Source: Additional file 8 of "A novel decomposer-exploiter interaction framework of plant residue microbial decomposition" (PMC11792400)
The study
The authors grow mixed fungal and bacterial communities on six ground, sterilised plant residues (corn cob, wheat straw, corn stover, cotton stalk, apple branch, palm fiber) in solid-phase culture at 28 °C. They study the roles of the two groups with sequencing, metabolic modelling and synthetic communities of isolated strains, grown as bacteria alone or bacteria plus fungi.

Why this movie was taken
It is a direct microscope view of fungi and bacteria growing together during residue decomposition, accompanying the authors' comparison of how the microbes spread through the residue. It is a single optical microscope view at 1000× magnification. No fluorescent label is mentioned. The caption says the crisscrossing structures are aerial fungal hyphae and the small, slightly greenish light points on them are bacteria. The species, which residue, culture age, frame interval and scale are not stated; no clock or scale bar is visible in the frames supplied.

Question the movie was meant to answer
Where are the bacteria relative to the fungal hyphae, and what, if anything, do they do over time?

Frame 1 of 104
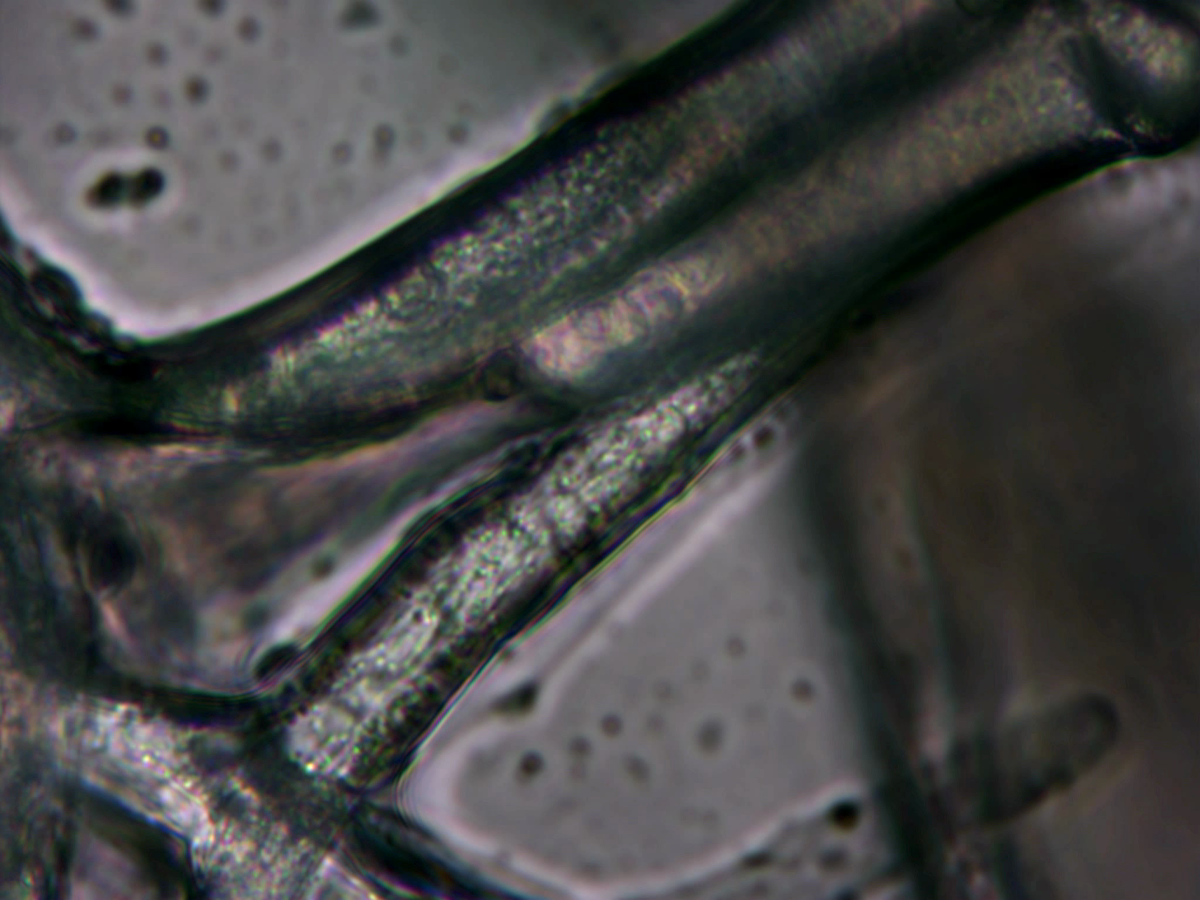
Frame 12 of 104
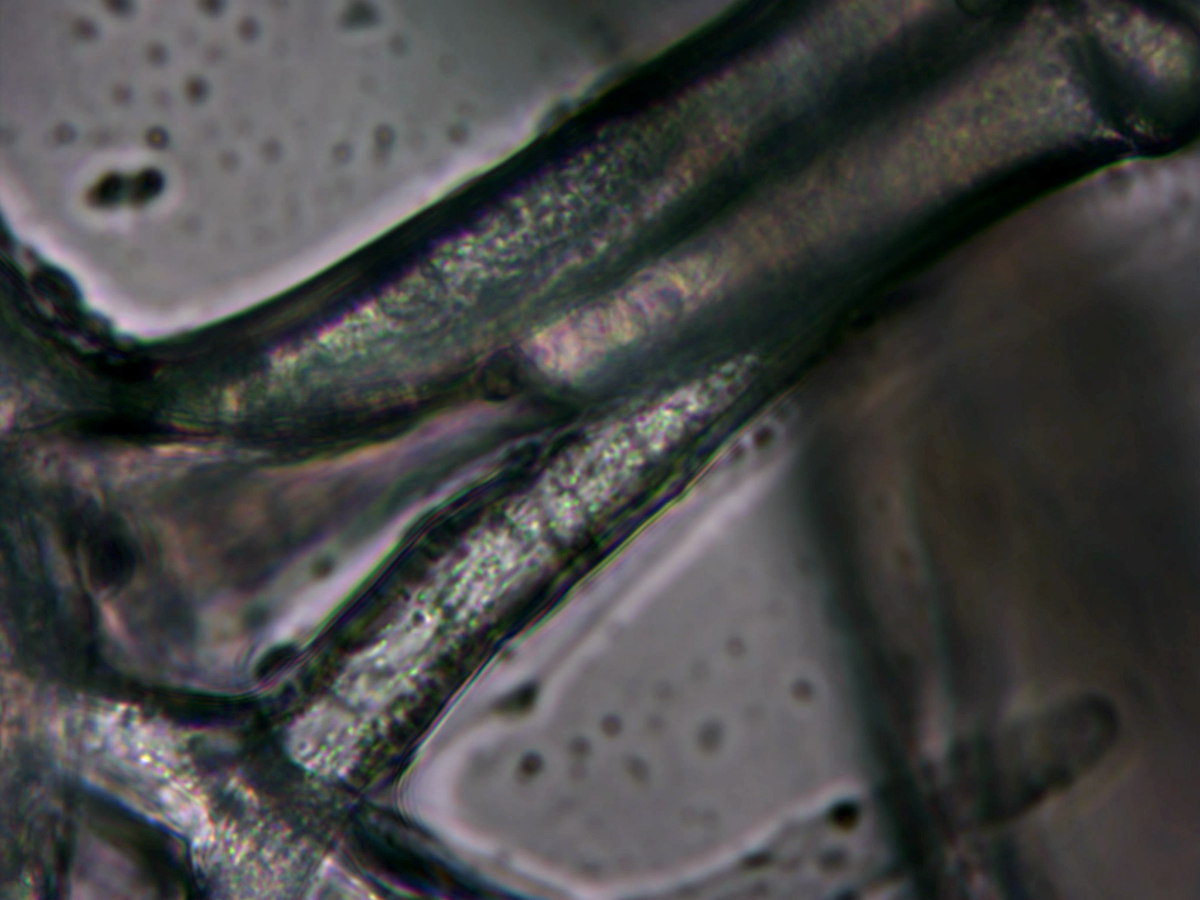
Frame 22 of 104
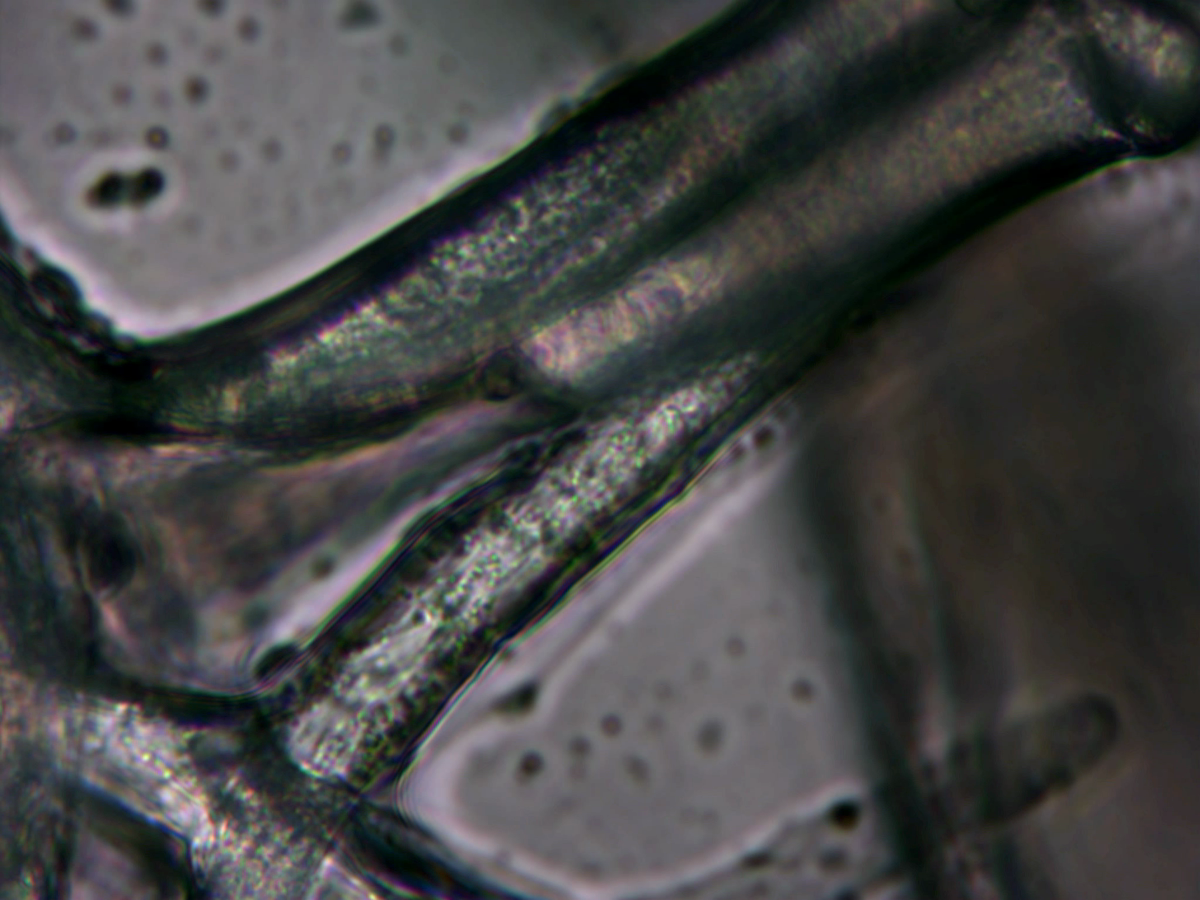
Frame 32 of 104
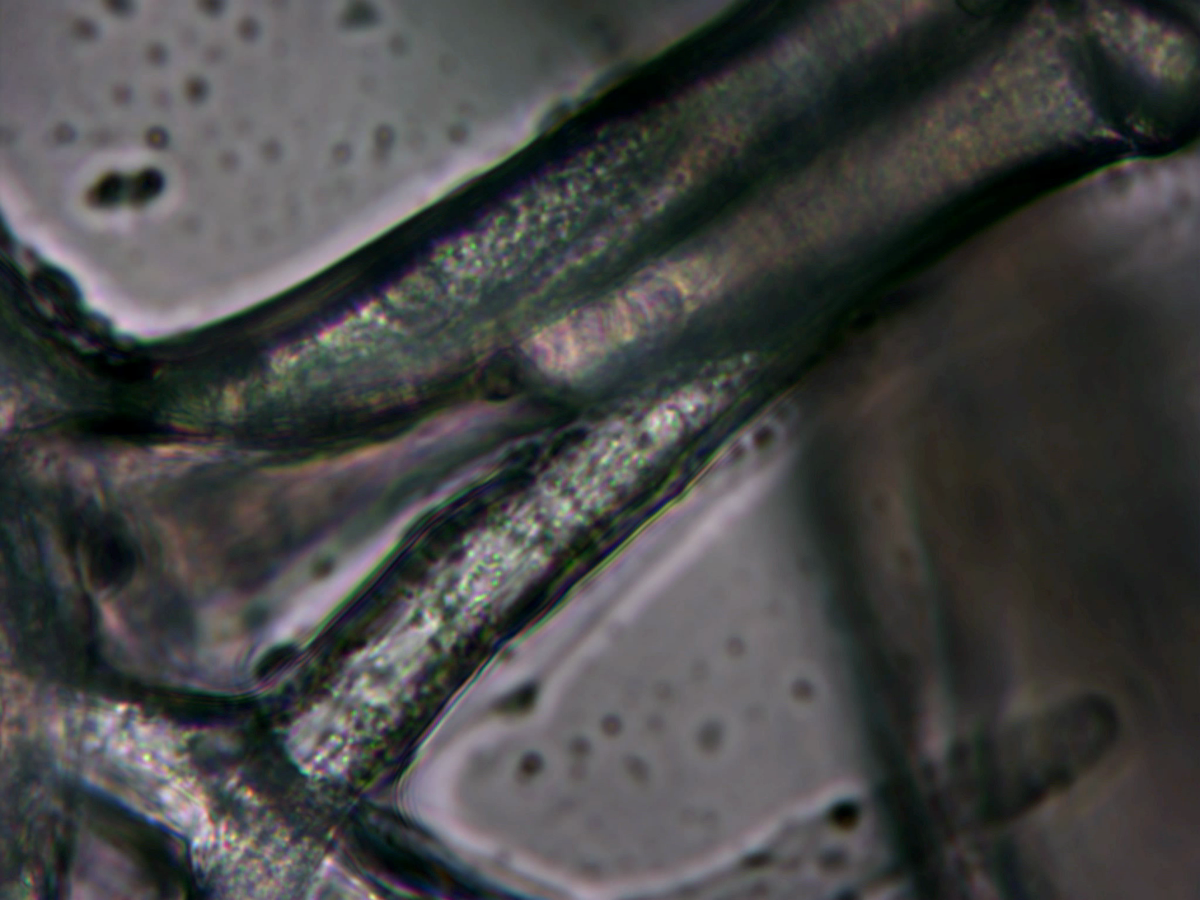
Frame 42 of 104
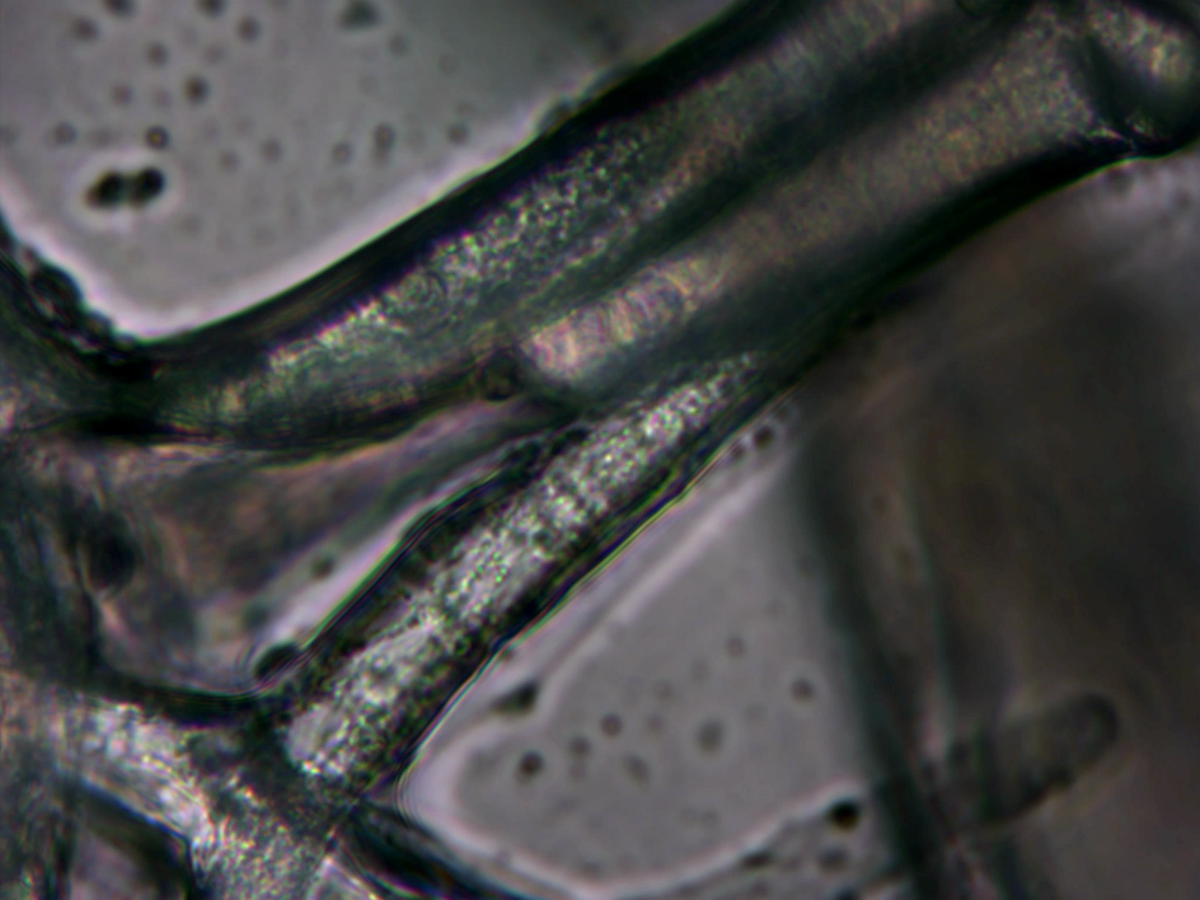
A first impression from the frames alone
Points fill the hypha's bright core but do not visibly stud its outer profile, which favours contents over a surface coat. Seen: the mobile points are densest in the bright central band, and the outer edge facing the lower open space stays a smooth line with no points protruding or travelling along it. The opposite edge has fixed dark lobes but no evident runners. Inference: bacteria coating a cylinder should also appear side-on at its edges, whereas granules inside a cylinder that acts as a lens would show mainly in its core. Bacteria restricted to the upper surface, or hidden in the dark refracting edge, remain possible. The slight tint used in the caption does not help, because similar fringes occur on walls and liquid edges.

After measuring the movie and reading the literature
Smooth hyphal edge cannot locate the moving specks
In one movie said to show bacteria travelling on fungal threads, the lower edge of the central thread stays steady, but moving specks are found almost up to that edge, so they could be the fungus's own contents or bacteria inside a smooth water film.

The deciding test cannot be run: with no focal series, stain, scale or fungus-only control, this movie cannot show whether the specks in its central hypha lie inside or outside the wall. What follows concerns one hypha.

The first reader argued that a surface coat should show in profile, whereas the specks fill the bright core and the edge stays smooth. The lower edge is indeed steady. The field does not drift, and outside one excluded junction stretch the outline never moved more than 1.4 px (median 0.08 px). Strong artificial blobs on the line were always detected; faint ones, and bright ones a few pixels outside it, were often missed by the outline measure. The tracker found zero directed specks beyond the edge, yet recovered dots injected there.

The claim that movement belongs to the core does not hold. The core looks busier because it is brighter; relative to brightness, the inner lower flank fluctuates as much or more. Movement stays above a dark control to about 8 px inside the line and reaches noise at 2 px. Three to nine short tracks, depending on threshold, lie within the last 15 px, against zero or one in shuffled frames, and others run in the upper dark flank where the reader saw none. These near-edge numbers are small.

Most specks go down-left, but not all. A first strict pass gave 15 of 15; looser settings gave 57 against 11 up to 94 against 27. A second granular hypha had no clear single direction. This weakens any argument from one-way flow.

A steady outline argues against bare cells projecting into air. It does not argue against bacteria submerged in a liquid film, whose own surface would be the smooth outline. Serratia swim in such layers around Mucor, and on Pythium bacteria were exclusively in films in 26 of 26 observations, with pulsing films sometimes moving them in bulk, while the hyphae also showed cytoplasmic streaming in 9 of 26. Edge-parallel static lines here could be fringes, a wall or a film.

I lean towards streaming contents, at about 58%: movement across nearly the full width, dense granules, slowly wandering larger bodies and a strong directional bias. Film transport keeps about 30%. The mechanism is inferred.

The source paper uses the movie to support a bacterial highway and already describes directional flow. The passages, Figs 1 and 5, and Figs S6, S7 and S9 contain no test of location. Its DNA data support joint spread in bulk without identifying these specks. Streaming, films and the inside/outside problem are all known, so this is a caution about one movie, not new biology.

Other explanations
1) Bacteria in a smooth liquid film, carried by flow or swimming: about 30%. FOR: published around Mucor hyphae; on Pythium, bacteria were exclusively in liquid films in 26 of 26 observations, film pulsing in 5 of 26 moved them rapidly and sometimes reversed flow. A film gives a smooth outline, so the outline test cannot exclude it; minority reverse tracks also fit; double lines at the edge and rounded junction fillets (by eye) may be a film. AGAINST: no clear separate inner hypha; strong bias to one direction needs flow rather than free swimming.
2) Bacteria inside the hypha, or a mixture of contents and surface cells: about 9%. Endohyphal bacteria are known (abstracts); untested here.
3) Bare bacteria protruding from an air-exposed wall: about 2% for the measured lower edge. Opposed by the steady outline and zero outside tracks; faint cells, cells on the upper surface or in the excluded stretch remain possible.
4) Drift, compression or noise making the movement: under 1%.

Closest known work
Nearest: PMC13637486 (passages opened): P. putida along Pythium hyphae; bacteria exclusively in liquid films 26/26, film pulsing 5/26, cytoplasmic streaming in the hyphae 9/26. Same two candidate movements; differs in device, known partners and fluorescence for the film.
PMC5780524 (passages opened): Serratia swim in the liquid layer around Mucor hyphae; same kind of claim, with identified partners and phase contrast.
PMC9199388 (passages opened): internal or external bacteria remains a grand challenge, approached with FISH and confocal imaging.
Not opened: PMC2694278 (Neurospora streaming), PMC12069525 (Trichoderma streaming).
Left as new: only the measurement that this particular movie's outline does not settle location; none of the papers found re-examines it.

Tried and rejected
Raw temporal SD as evidence for core-only movement: follows brightness. 'All tracks go one way': held in the first tracker (15/15) but not under looser rules (57/11 to 94/27), so dropped. 'No inner static line': replaced, since a line test finds edge-parallel lines of uncertain origin. Shear peak as speed: sat at the search limit. Outline deviations at x=173-210: excluded as a junction/dot region. Green tint: mean differs but distributions overlap. Searches on lens effects and Mucor streaming gave nothing directly useful.

